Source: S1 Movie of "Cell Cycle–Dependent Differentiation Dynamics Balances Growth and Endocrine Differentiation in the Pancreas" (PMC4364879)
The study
The authors culture dorsal pancreatic buds from mouse embryos, film them in 3-D at single-cell resolution, and track individual nuclei to ask how single progenitor cells contribute to organ growth and to the formation of endocrine cells.

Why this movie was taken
It is the overview of the live-imaging set-up, showing a whole stitched field rather than selected tracked cells. The bud came from an E12.5 Pdx1-tTA/+; tetO-H2B-GFP embryo and was kept for 24 h on a fibronectin-coated coverslip before filming. Green is H2B-GFP, a histone fusion that marks the nuclei of Pdx1-expressing pancreatic epithelial cells; tissue that does not express it appears black. There is no drug or other treatment. Single panel: each frame is a maximum intensity projection of a confocal stack, stitched from 12 positions (3x4 tiles), one frame every 6 min. The printed clock (h:min:s) runs from 0:00 to 24:06. Scale bar 50 µm.

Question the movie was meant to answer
What do the labelled epithelial cells, and the explant as a whole, do during a day of imaging in culture?

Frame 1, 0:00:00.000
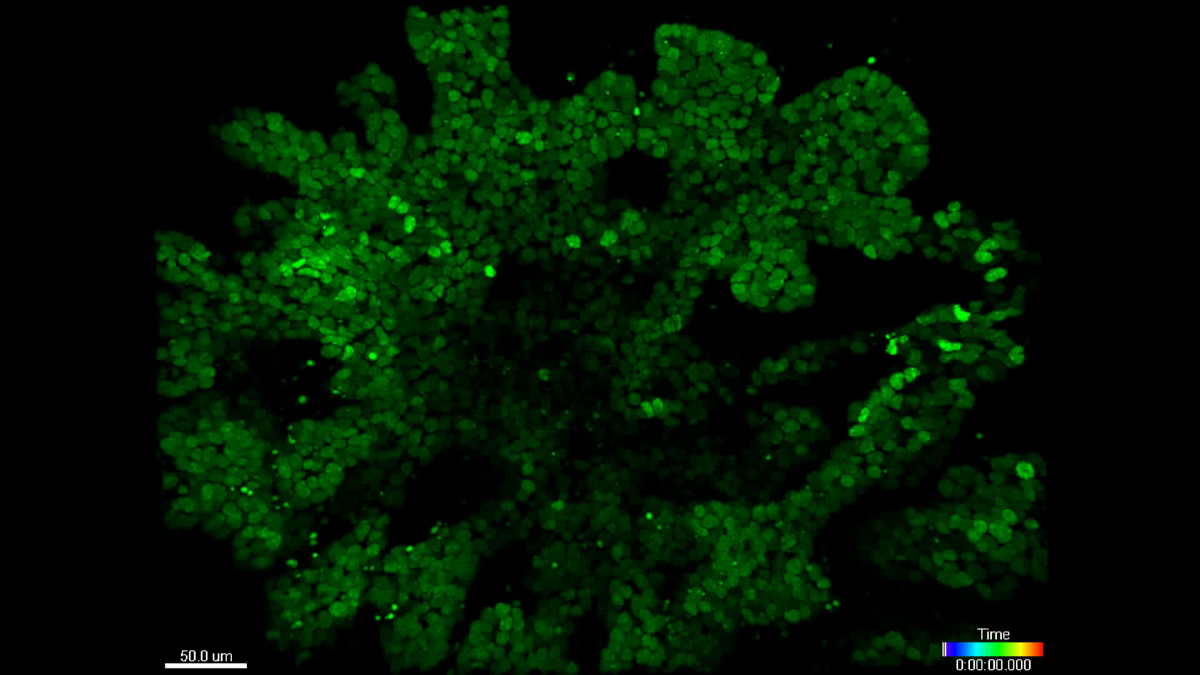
The explant is a dorsal pancreatic bud, an epithelium of progenitors that normally grows by division while folding into branches within mesenchyme. From other work, around this age the progenitors begin to sort into tips, which become biased toward acinar fate, and an inner trunk that yields duct and endocrine cells, the latter through a Neurog3-expressing stage. Pdx1-tTA drives H2B-GFP in the epithelium, so each nucleus can be followed through movement and division; the reporter does not by itself distinguish progenitor from endocrine cell. Filming for a day asks how individual divisions and movements add up to organ growth and cell fate.

After a day on fibronectin, the bud has already spread and branched: blunt lobes packed with nuclei radiate from a broad core, separated by unlabelled clefts that probably hold mesenchyme, though cell-free space would look the same. Nuclei in the core are dimmer, perhaps because they lie deeper or carry less reporter, so this is not evidence of a different fate. Scattered brighter nuclei, including a looser group along the thin strands at one flank, may hold more H2B-GFP or more compact chromatin. The small bright fragments are probably debris from dying cells. Growth and motion cannot be judged yet.

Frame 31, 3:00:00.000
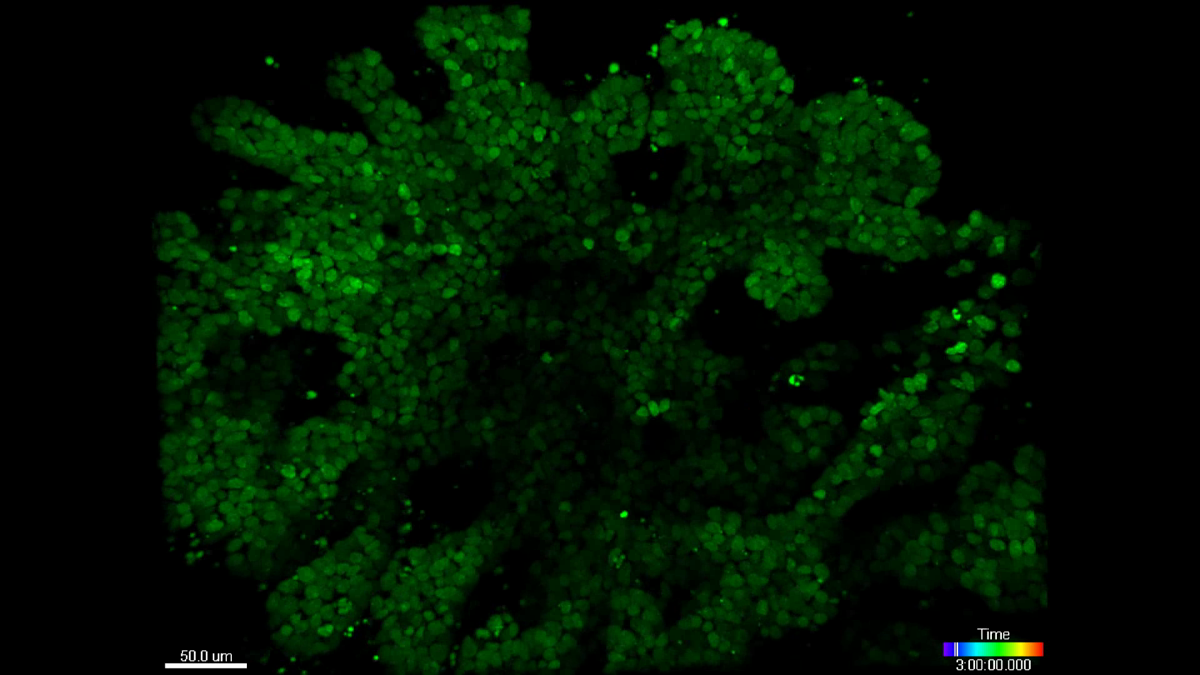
The epithelium is remodelling its branches while staying a connected sheet. The fingers on one flank push outward by roughly 10 µm, and one small bud there now stands clear on a longer stalk. On the opposite side the rounded lobes shift the other way, so simple stage drift cannot explain it all. Several lobes gain smoother outlines, and the clefts between neighbouring lobes on the lower margin sharpen. This probably combines cell rearrangement and adhesion-driven compaction, while division adds cells: in the stalk of the small bud one nucleus condenses into a ring, then a plate, and separates into two chromatin sets at 2:06, all within about 20 minutes. A nucleus in the inner bud on the other side becomes a bright rosette and then looks two-lobed, probably another mitosis.

Among the loose cells along the thin strands, some bright nuclei break into fragments and a new fragmented nucleus appears beside them, consistent with apoptosis. Some of their brightness was therefore probably condensed, dying chromatin. The strands also dim, but the bud and outer lobe lose a similar 15-20%, so this is mostly imaging and no evidence of cell loss. Fragments also collect around the lobes, but most of the epithelium stays intact.

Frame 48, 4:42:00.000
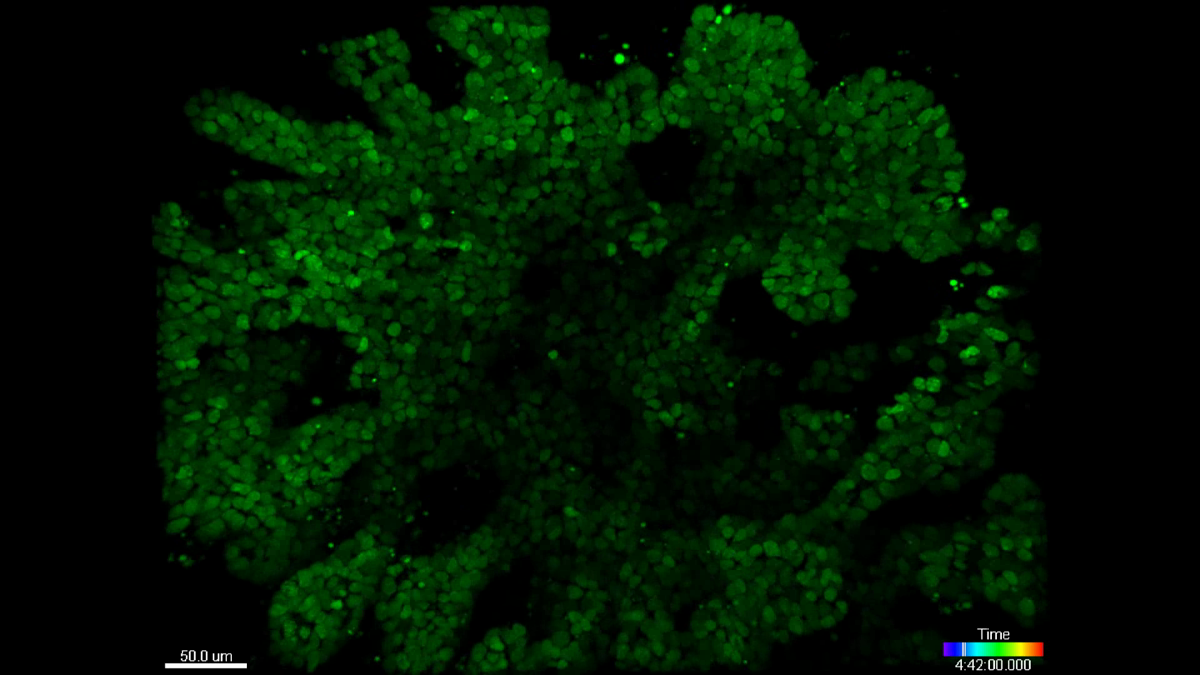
The epithelium keeps spreading, and unevenly: the two rounded lobes and the stalked bud beside them move together outward by about 10-15 µm, gradually over the interval, while the lobes on the far lower flank hardly move. The neighbourhood therefore travels as a cohesive unit, with tension, substrate adhesion and cell rearrangement probably contributing. Cells are also dividing: one nucleus in the long finger and one in a lobe on the far lower flank each form a plate and split into two separating chromatin sets, at 4:24 and 4:30, so crowding from division may add to the spreading. The bud keeps its rounded, tightly packed form.

Cell death goes on at low level. At the edge of the outer lobe, a nucleus takes on a ring-like outline and bright round fragments appear at that spot within about half an hour, a sequence matching chromatin condensing at the nuclear rim and then apoptotic break-up. The fragmented nucleus in the gap below the bud scatters within 20 minutes and is then lost, through clearance or drift. Several bright nuclei along the strand stay intact, so much of that brightness probably reflects reporter level rather than dying chromatin.

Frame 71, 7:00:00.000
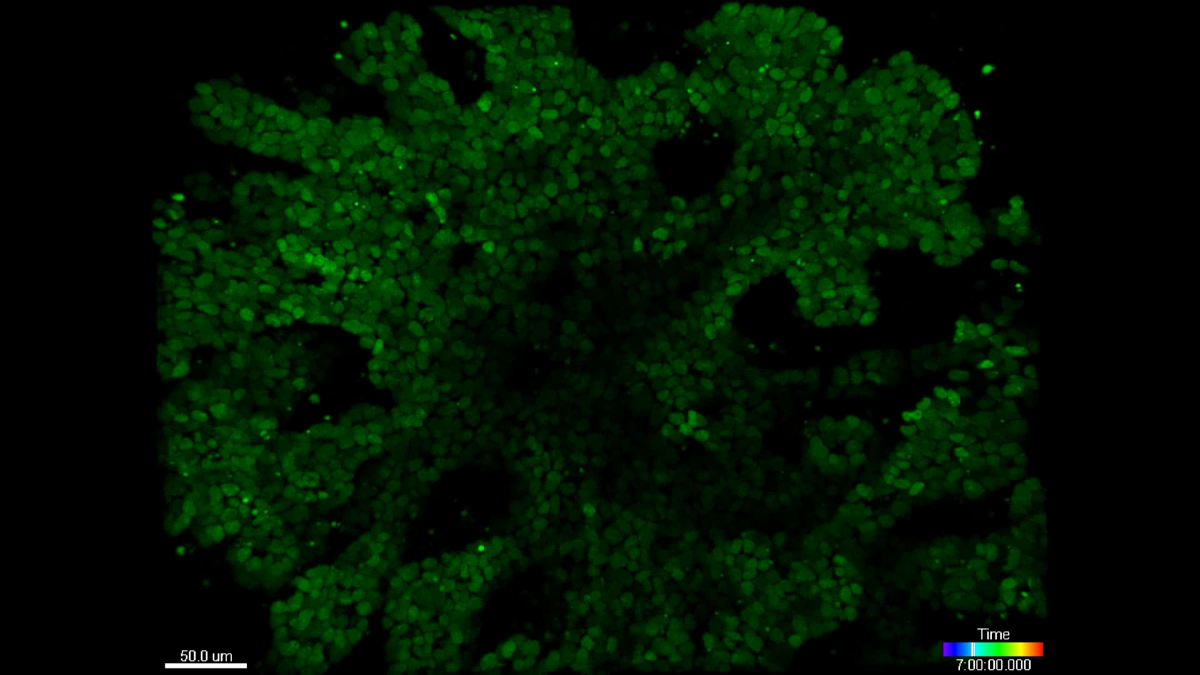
The epithelium keeps flowing, and the flow now reshapes its branches. The two rounded lobes slide sideways together, the inner one by about 20 µm and the outer one's free edge by only about 10 µm, so the outer lobe narrows and extends outward. Lobes on the far lower flank barely move. This uneven movement suggests cells are exchanging neighbours, though tension from spreading tissue or mesenchyme could contribute. The stalked bud travels along, but its neck broadens and its base merges with the parent lobe, so its earlier separation was not a step toward a lasting branch. The nearby gap becomes rounder and cleaner.

Division accompanies the rearrangement. Two nuclei inside the outer lobe each condense into a plate and part as two chromatin sets, at 5:54 and 6:30; others do so in a far-flank lobe at 6:30 and in the loose tissue below the bud at 4:54. Daughters decondense among their neighbours within about half an hour. Bright fragments gather just outside the outer lobe's margin and drift away, consistent with shedding of dying cells while the lobe's edge stays continuous.

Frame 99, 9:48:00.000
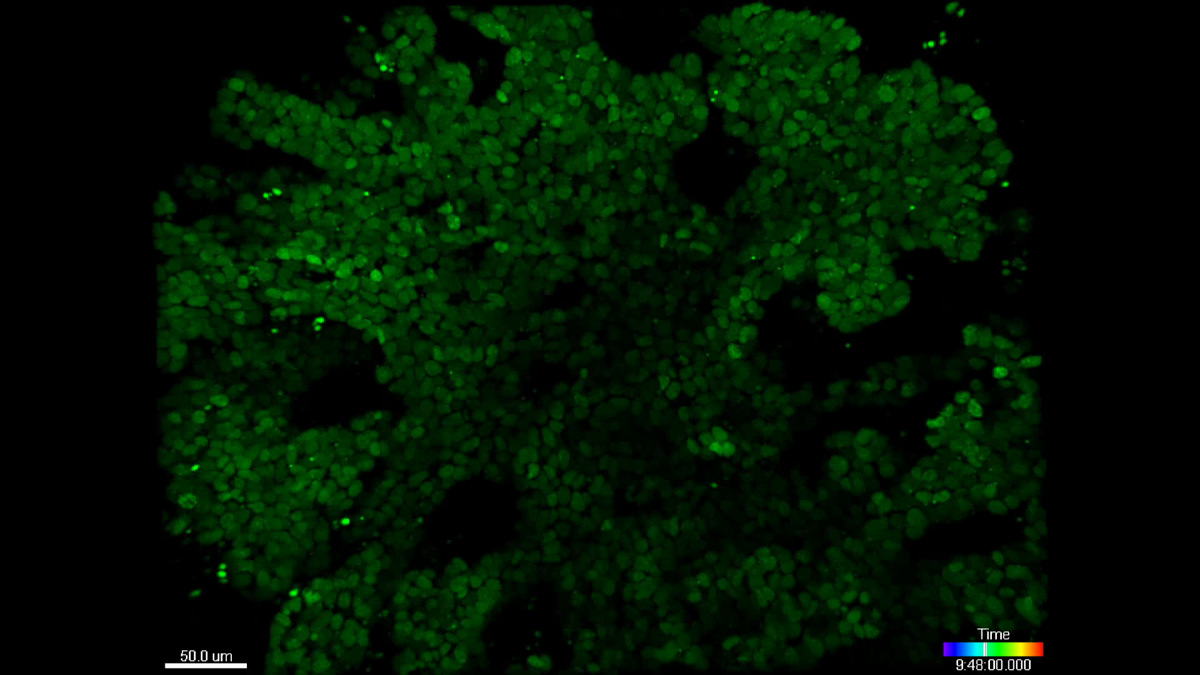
The explant continues to shift, and much of the movement is shared: the outer lobe, bud, enclosed gap and core cells travel the same way by about 10-20 µm, and the finger on the opposite flank moves inward. Part of the flow I described earlier may therefore be the explant sliding or turning on its substrate. Local remodelling remains, because some lower lobes barely move and the outer lobe's margin advances most and fills out. The stalked bud's squared end becomes a rounded knob, probably through cell rearrangement and surface compaction. Between the two upper lobes, the cell bridge over the enclosed gap thins until a narrow cleft nearly opens it outward, suggesting that cells withdraw toward either lobe.

Progenitors divide in moving and anchored tissue alike: plates split into two chromatin sets in the inner lobe (7:48), the outer lobe's edge (8:18), a far-flank lobe (8:30) and the base of the small upper finger (9:00). Death mostly touches the margins. Isolated cells beyond the outer lobe become bright, compact bodies, then dim fragments within an hour or so, consistent with apoptosis. Bright fragments also collect on the small upper finger as it narrows, so it probably loses cells.

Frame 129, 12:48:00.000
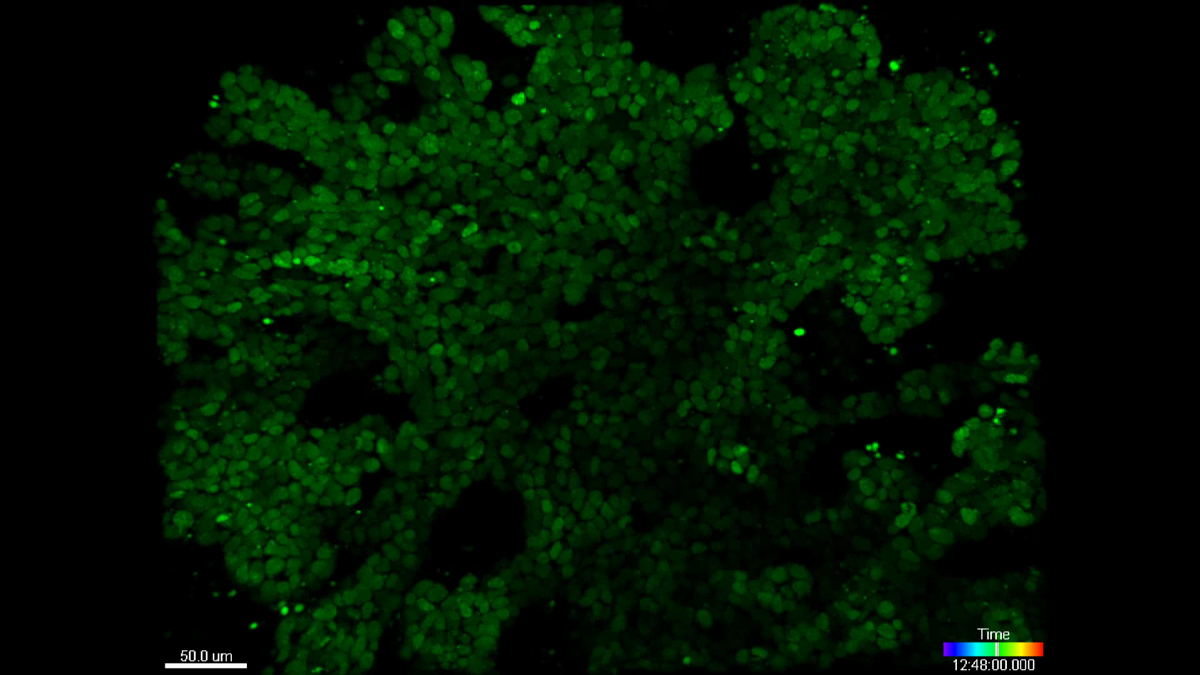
The explant keeps stretching and reshaping. The core, enclosed gap and upper lobes move the same way by about 10-20 µm, while the long finger's tip on the opposite flank stays put, so sliding alone cannot explain the change. The outer lobe's free margin advances less than the inner lobe and bud behind it and looks flatter and more ragged, but it has now come within about 10 µm of the imaged field's border, so this shape may be partly cut off rather than remodelled. The cleft between the two lobes deepens. Small openings in the core become clearer, perhaps as spreading pulls the epithelium apart, though nuclei alone cannot distinguish gaps from lumens. The bud narrows from a rounded knob to an irregular tip, so its compact shape was temporary.

Division continues, with plates parting into two chromatin sets near the upper core at 10:24 and in the long finger at 12:12. Death continues too: fragments appear at the bud's base after about two hours, and a compact bright body persists in the gap below for nearly as long, probably an apoptotic cell not yet cleared. The small upper finger instead broadens into a rounded tip as neighbouring fragments disappear, so its earlier narrowing was not lasting cell loss.

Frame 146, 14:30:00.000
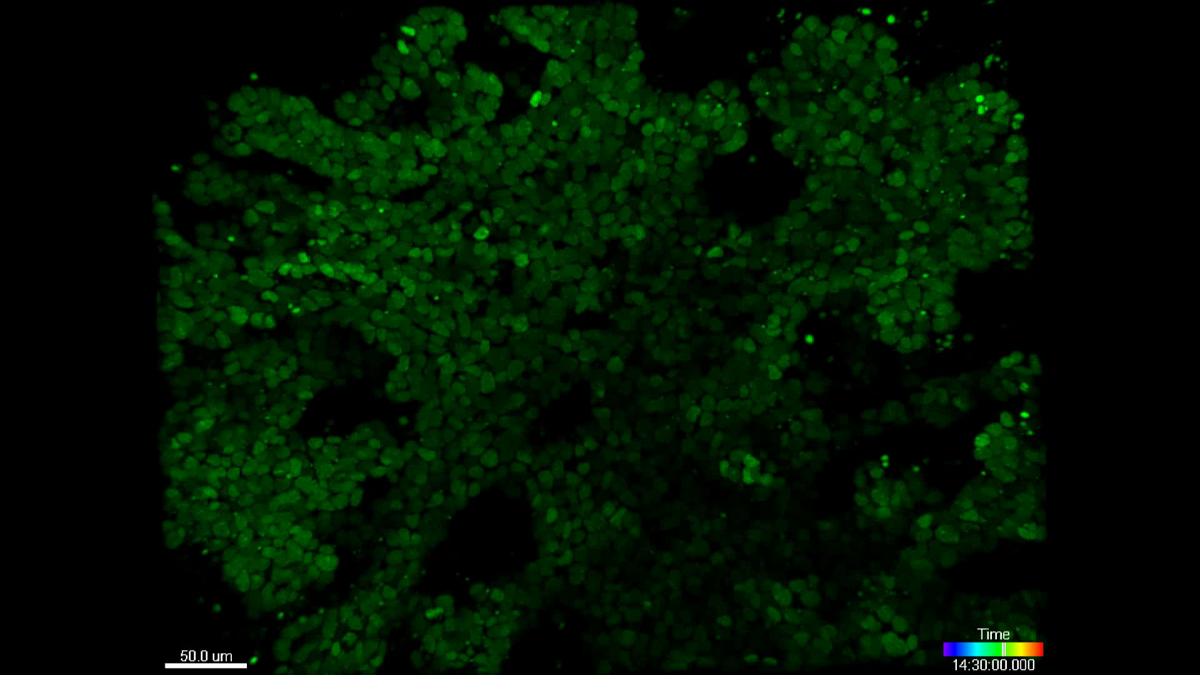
The upper explant shifts together again: the inner lobe, bud, enclosed gap and, this time, the long finger's tip on the opposite flank all move the same way by roughly 10 µm. Sliding or traction on the whole tissue probably explains much of this, but a rounded lobe on the far lower flank hardly moves, so the sheet must still deform. The cleft beside the enclosed gap widens and now clearly opens outward, supporting cell withdrawal toward either side. One small core opening narrows to a slit, so these spaces do not simply enlarge as the tissue spreads. The outer lobe's straight flank now lies along the border of the imaged field, so its cells are leaving view.

At this moment a bright nucleus in the small upper finger has just split into two separated chromatin plates, a division caught in anaphase; others divide in the bud (13:18) and near the base of the long finger (14:24). Death remains scattered. Bright fragments flare at the bud's base, then fade within about 35 minutes, while another cluster appears in the outer lobe within 20 minutes; both fit apoptotic break-up. The compact body below the bud finally shrinks and dims, consistent with slow degradation or clearance.

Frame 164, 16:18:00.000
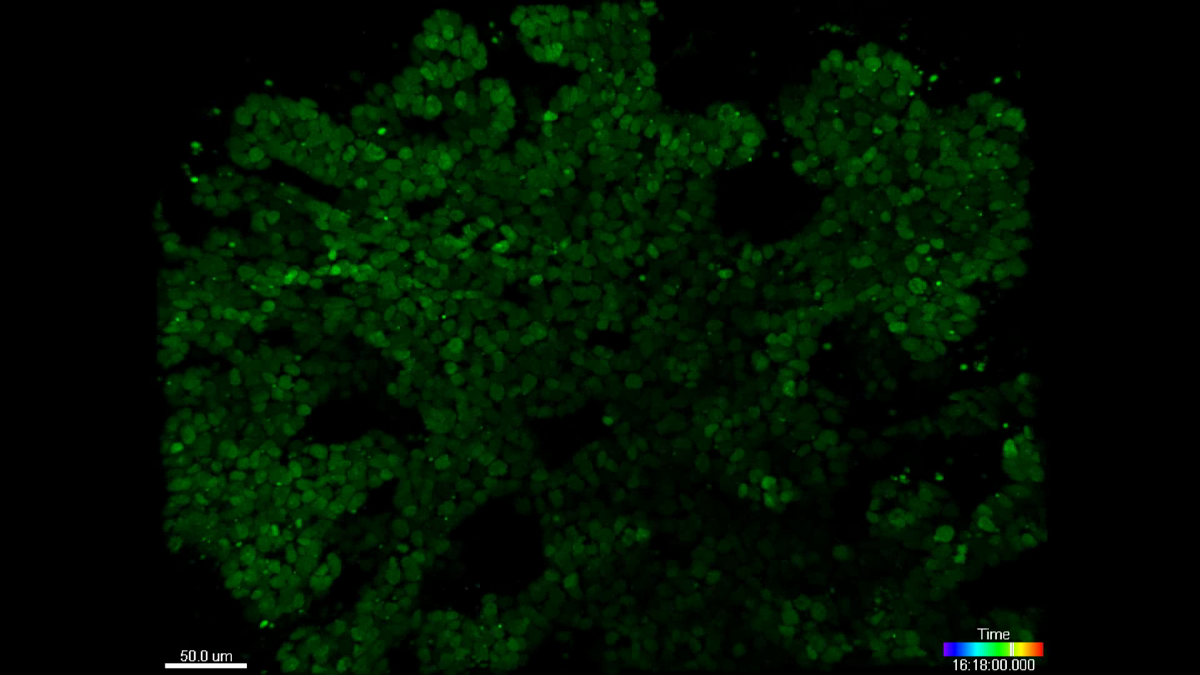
The upper half of the explant is now moving toward the lower part. The outer margins of the two upper lobes draw back from the field's upper border by about 15-20 µm, while the lowest lobe on the far flank hardly shifts. The enclosed gap and small core openings travel the same way. Between moving and stationary tissue, one large gap flattens into a spindle, but the core opening beside it widens. Sliding or pulling probably drives the shared motion, with local tension and rearrangement deforming the sheet differently. Tissue in the outer lobe slides past the imaged field's border, where its flank is cut straight. The bud shortens and broadens into its parent lobe, again failing to become a lasting branch.

In the knob beside the enclosed gap, a plate parts into two chromatin sets at 15:42 and both daughters remain visible for about half an hour, a clear mitosis; divisions also occur in a lower lobe (14:42) and the broad upper lobe (15:36). The outer lobe's apoptotic cluster disperses within about 35 minutes, and fresh fragments appear beside the long finger's tip, so turnover continues while most nuclei remain intact.

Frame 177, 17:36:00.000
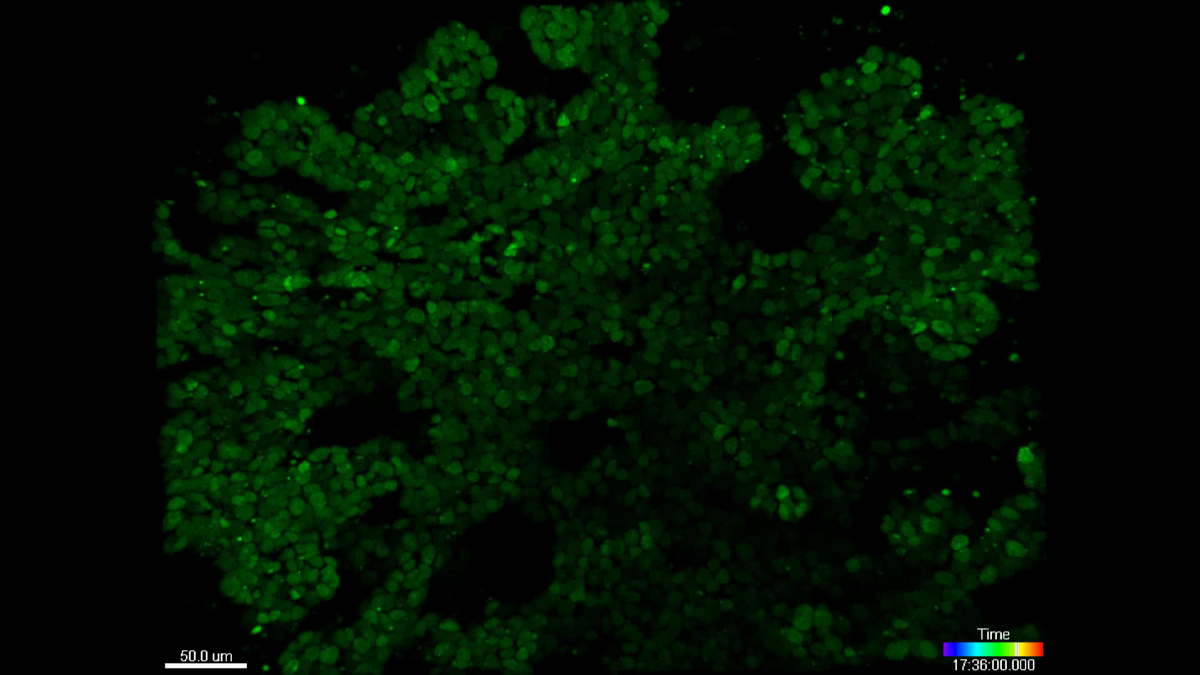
The tissue is still creeping as one piece while its tips change shape. The upper fingers, enclosed gap and core shift together by under 10 µm, whereas the lowest far-flank lobe again stays put, so traction or sliding on a deforming sheet still fits. The bud below the upper lobes swells outward by about 10 µm into a smooth, rounded knob, so its merging was also temporary; cell rearrangement and surface compaction probably reversed it.

Below the long finger, on the flank opposite the bud, a row of bright, elongated nuclei flares, sheds small fragments, then breaks into two dimmer groups with slits between, probably partial cell death plus stretching. Nearby, bright nuclei come to ring a small core opening, which could be a lumen or merely a gap. In the upper lobe facing the cleft, a plate parts into two chromatin sets at 17:24, another division.

At the long finger's edge, a nucleus brightens and within about 20 minutes sits just outside the margin as a compact body, consistent with extrusion of a dying cell. Another bright body flares in the core, then fades within about half an hour, so death is not confined to margins.

